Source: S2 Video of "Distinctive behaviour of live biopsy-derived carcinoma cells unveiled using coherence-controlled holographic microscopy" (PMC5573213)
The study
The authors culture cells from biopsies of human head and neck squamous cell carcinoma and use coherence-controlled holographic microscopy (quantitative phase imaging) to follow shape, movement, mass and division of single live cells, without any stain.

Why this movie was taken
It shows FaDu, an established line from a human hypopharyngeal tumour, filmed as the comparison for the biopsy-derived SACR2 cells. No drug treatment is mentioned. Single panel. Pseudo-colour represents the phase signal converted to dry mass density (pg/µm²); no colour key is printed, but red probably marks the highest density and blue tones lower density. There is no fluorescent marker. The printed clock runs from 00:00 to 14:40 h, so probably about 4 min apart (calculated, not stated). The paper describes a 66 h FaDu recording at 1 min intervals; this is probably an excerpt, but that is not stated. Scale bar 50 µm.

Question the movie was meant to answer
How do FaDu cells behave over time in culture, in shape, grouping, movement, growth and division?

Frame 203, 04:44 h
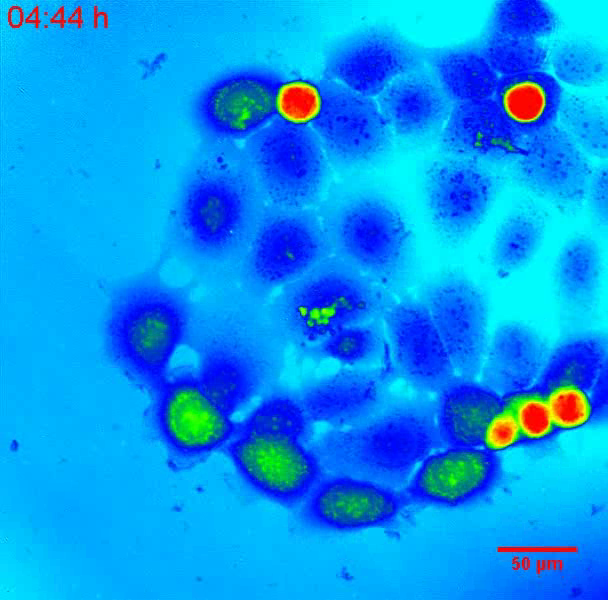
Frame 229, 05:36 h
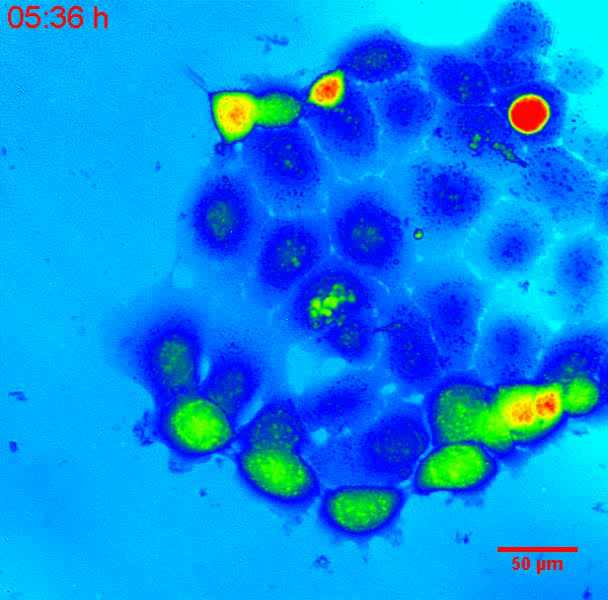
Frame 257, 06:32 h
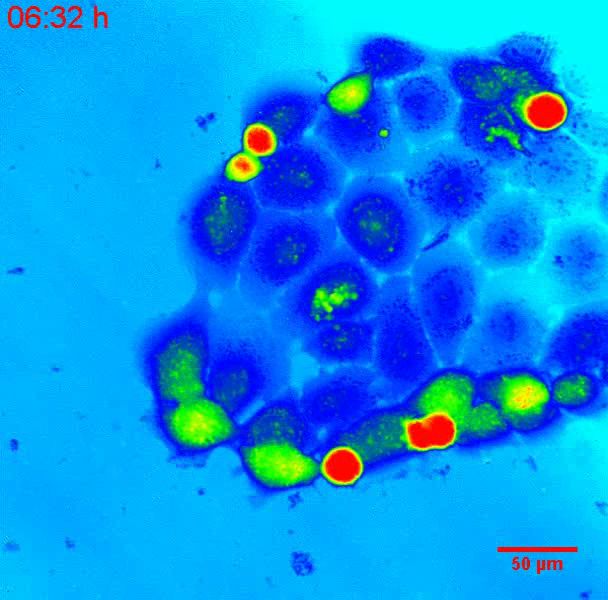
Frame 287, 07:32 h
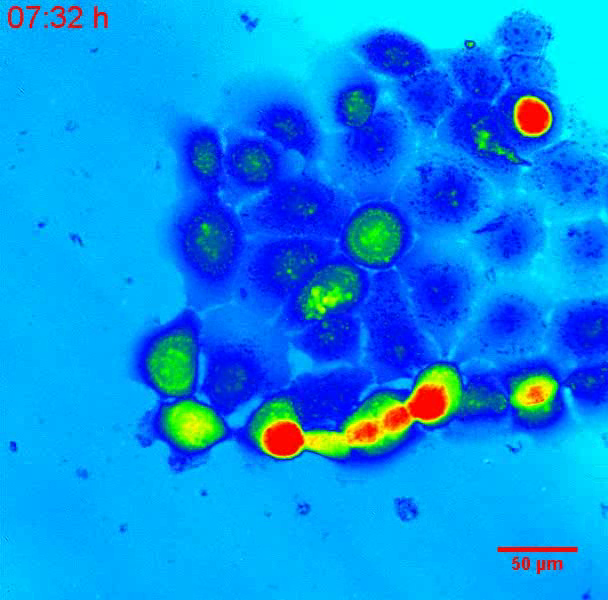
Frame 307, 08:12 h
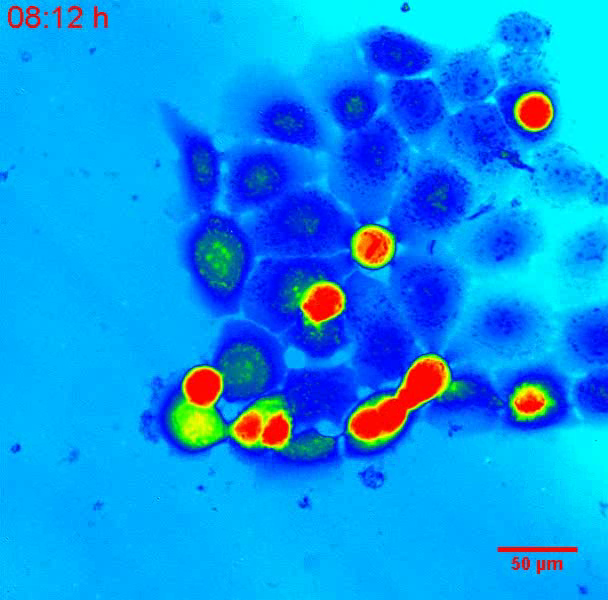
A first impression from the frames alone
Divisions proceed along the free edge in near spatial order, like a relay. Seen: edge cells divide at about 04:28 and 05:02 (lower right), 06:40 and 06:42 (mid lower edge), 07:42 (further left) and 08:28 (left corner). Apart from the first adjacent pair, each division lies further along the edge than the last. The path is roughly 200 µm over about 4 h, estimated by eye. At the upper left, divisions at 05:10, 06:22 and 09:36 run the other way, so both series end on the left margin. My notes recorded clustering in time but not this order. Known: in other epithelia, stretch can push G2 cells rapidly into mitosis through Piezo1. Inference: each rounding cell may pull on the next edge cell and trigger it if it is already in G2. A lineage laid down along the edge, or chance, could give the same order.

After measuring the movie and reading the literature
Tumour colony edge divides in near spatial order
In one tumour-cell island, ten neighbouring cells along one stretch of free edge divided within about five hours (nine seen clearly, one inferred), in an order closing on the left side from both ends, but the film does not show that one division sets off the next.

The tests that would decide this, cell births, cell-cycle markers and a mechanical block, cannot be run on this film. The one mechanical test that could be run did not support a relay: of three cells said to be pulled into division, one shifts toward its neighbour before condensing, on a noisy track, and two shift away.

What is seen is one island of FaDu carcinoma cells. I tracked its edge cells back to the start and listed divisions in close-up. The first reader's six lower-edge times are right: 04:24, 04:54, 06:32, 06:40, 07:44 and 08:24. Three divisions were missed. The corner cell between the fifth and sixth rounds only after the sixth has divided, so it was skipped; its own division is inferred from a saturated clump. Two second-row cells divide at 08:32 and 09:04, back to the right.

The front row still shows order. Ten of ten cells on the arc, nine seen and one inferred, divide within 5.2 h. Counting three quiet upper-margin cells as edge, it is 10 of 13 against 4 of 23 elsewhere. Times rise from both ends toward the left margin. A free shuffle matches this about twice in a thousand; keeping neighbours together as possible sisters weakens it to 0.02-0.04. Adding the two second-row cells weakens the lower series to p 0.04. The arc and window were chosen after watching.

Does one division cause the next? A thin tether joins one rounding cell to its neighbour, which rounds within minutes. But a rounding cell also draws in toward whatever it is attached to. Gaps between neighbours are uneven (0, 6, 66, 104, 140 minutes), and one cell enters mitosis 38 minutes before its supposed trigger divides. In dog kidney epithelium tension can release cells waiting in G2, so a relay is possible, not shown.

I favour an edge cohort already close together in the cell cycle, with related cells side by side. Related cancer cells do have correlated cycles. This too is untested. The edge cells were not significantly thicker at the start than all other cells (p 0.12), only after rounded cells and debris were excluded (p 0.008), and thickness did not predict order.

The paper's FaDu figures show shape, speed and doubling time; its mitosis chart is for SACR2 only and has no positions. The SACR2 movie is not a fair test. The full 66 h recording, with births mapped and order shuffled within families, would settle whether anything beyond kinship remains.

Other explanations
1. Mechanical relay (a rounding or dividing neighbour pulls a G2 cell into mitosis), about 15%. Needed test: pulling before condensation, then ablation or junction block. The first, as far as it can be run, does not support it: 1 of 3 candidates shifts toward the neighbour first, and that track is noisy; two of three shift away. Also against: D4 enters 38 min BEFORE D3 divides; D6 skips D9; lags after the neighbour's division run 84 min (D1-D3), 20 (D4-D5), 30 (U1-U2), 152 (U2-D10); D7, beside D1 and D3, waits until f317. For: a visible tether joins D4 to rounding D3 (f233-241), D5 is stretched and touches D4's daughter before rounding, some lags are short (D6-D9 20 min), and tension can trigger G2 cells within about an hour (PMC7617330).
2. Chance plus choice of arc and window, about 15%. For: one island, post hoc. Against: free-shuffle p about 0.002; 20 mitoses cluster in space-time at <80 um and <90 min, 15 pairs against 6.7 (p 0.0004), though not at <50 um and <30 min, 2 against 1.3 (p 0.40). Lineage predicts clustering too.
3. Edge-wide retraction or a spreading chemical signal, about 5%. For: D9 thickens over about 4 h. D10 is displaced inward before it condenses fully. No direct evidence.
Artefact: a background step at f198 does not create divisions.

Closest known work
Nearest opened: PMC7617330 (keyword passages). Dense MDCK cells waiting in G2 enter mitosis in a burst after release of confinement or about 1 h of stretch, through E-cadherin and Wee1. Same: tension, free edge, G2 to M. Differs: a population burst; the passages read describe no cell-by-cell sequence. It cites Gudipaty 2017 (Piezo1; not opened).
PMC6381790 (keyword passages): stretch raises Xenopus division rate for 40-60 min and dividing cells are larger. Same: stress cues mitosis. Differs: imposed stretch, no sequence.
PMC7018508 (keyword passages): cycle lengths correlate among sisters to second cousins in cancer cells; no edge geometry, and no regional difference in cycle length was found.
Abstract only, not opened: PMC7498264 (proliferation patterns in expanding epithelia), PMC4337632 (ERK spreading in skin), PMC3813724 (mitotic wavefronts in the syncytial fly embryo).
What is left as new: the ordered edge sequence itself, in one island, without a cause.

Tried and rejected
Early mass or thickness as predictor of order: no correlation, n=10, crude proxy. Thickness as a mark of the cohort: not significant against all peaks. Pull before condensation: 1 of 3; a first version using peak tracks crashed and showed 12-16 px jumps; the centroid tracks also suffer from neighbours entering the window, and the control cells U1 and I1 move about 4 px before condensing. Automatic forward tracking failed for D4, D5, D7, D8 and part of D9; the D8 back-track is unreliable. Binomial test against a 20 h doubling time not used (post hoc window). Neighbour time difference 83 against 134 min shuffled, p 0.023: lineage predicts it too. Late divisions and the right-border cell were not used for order.

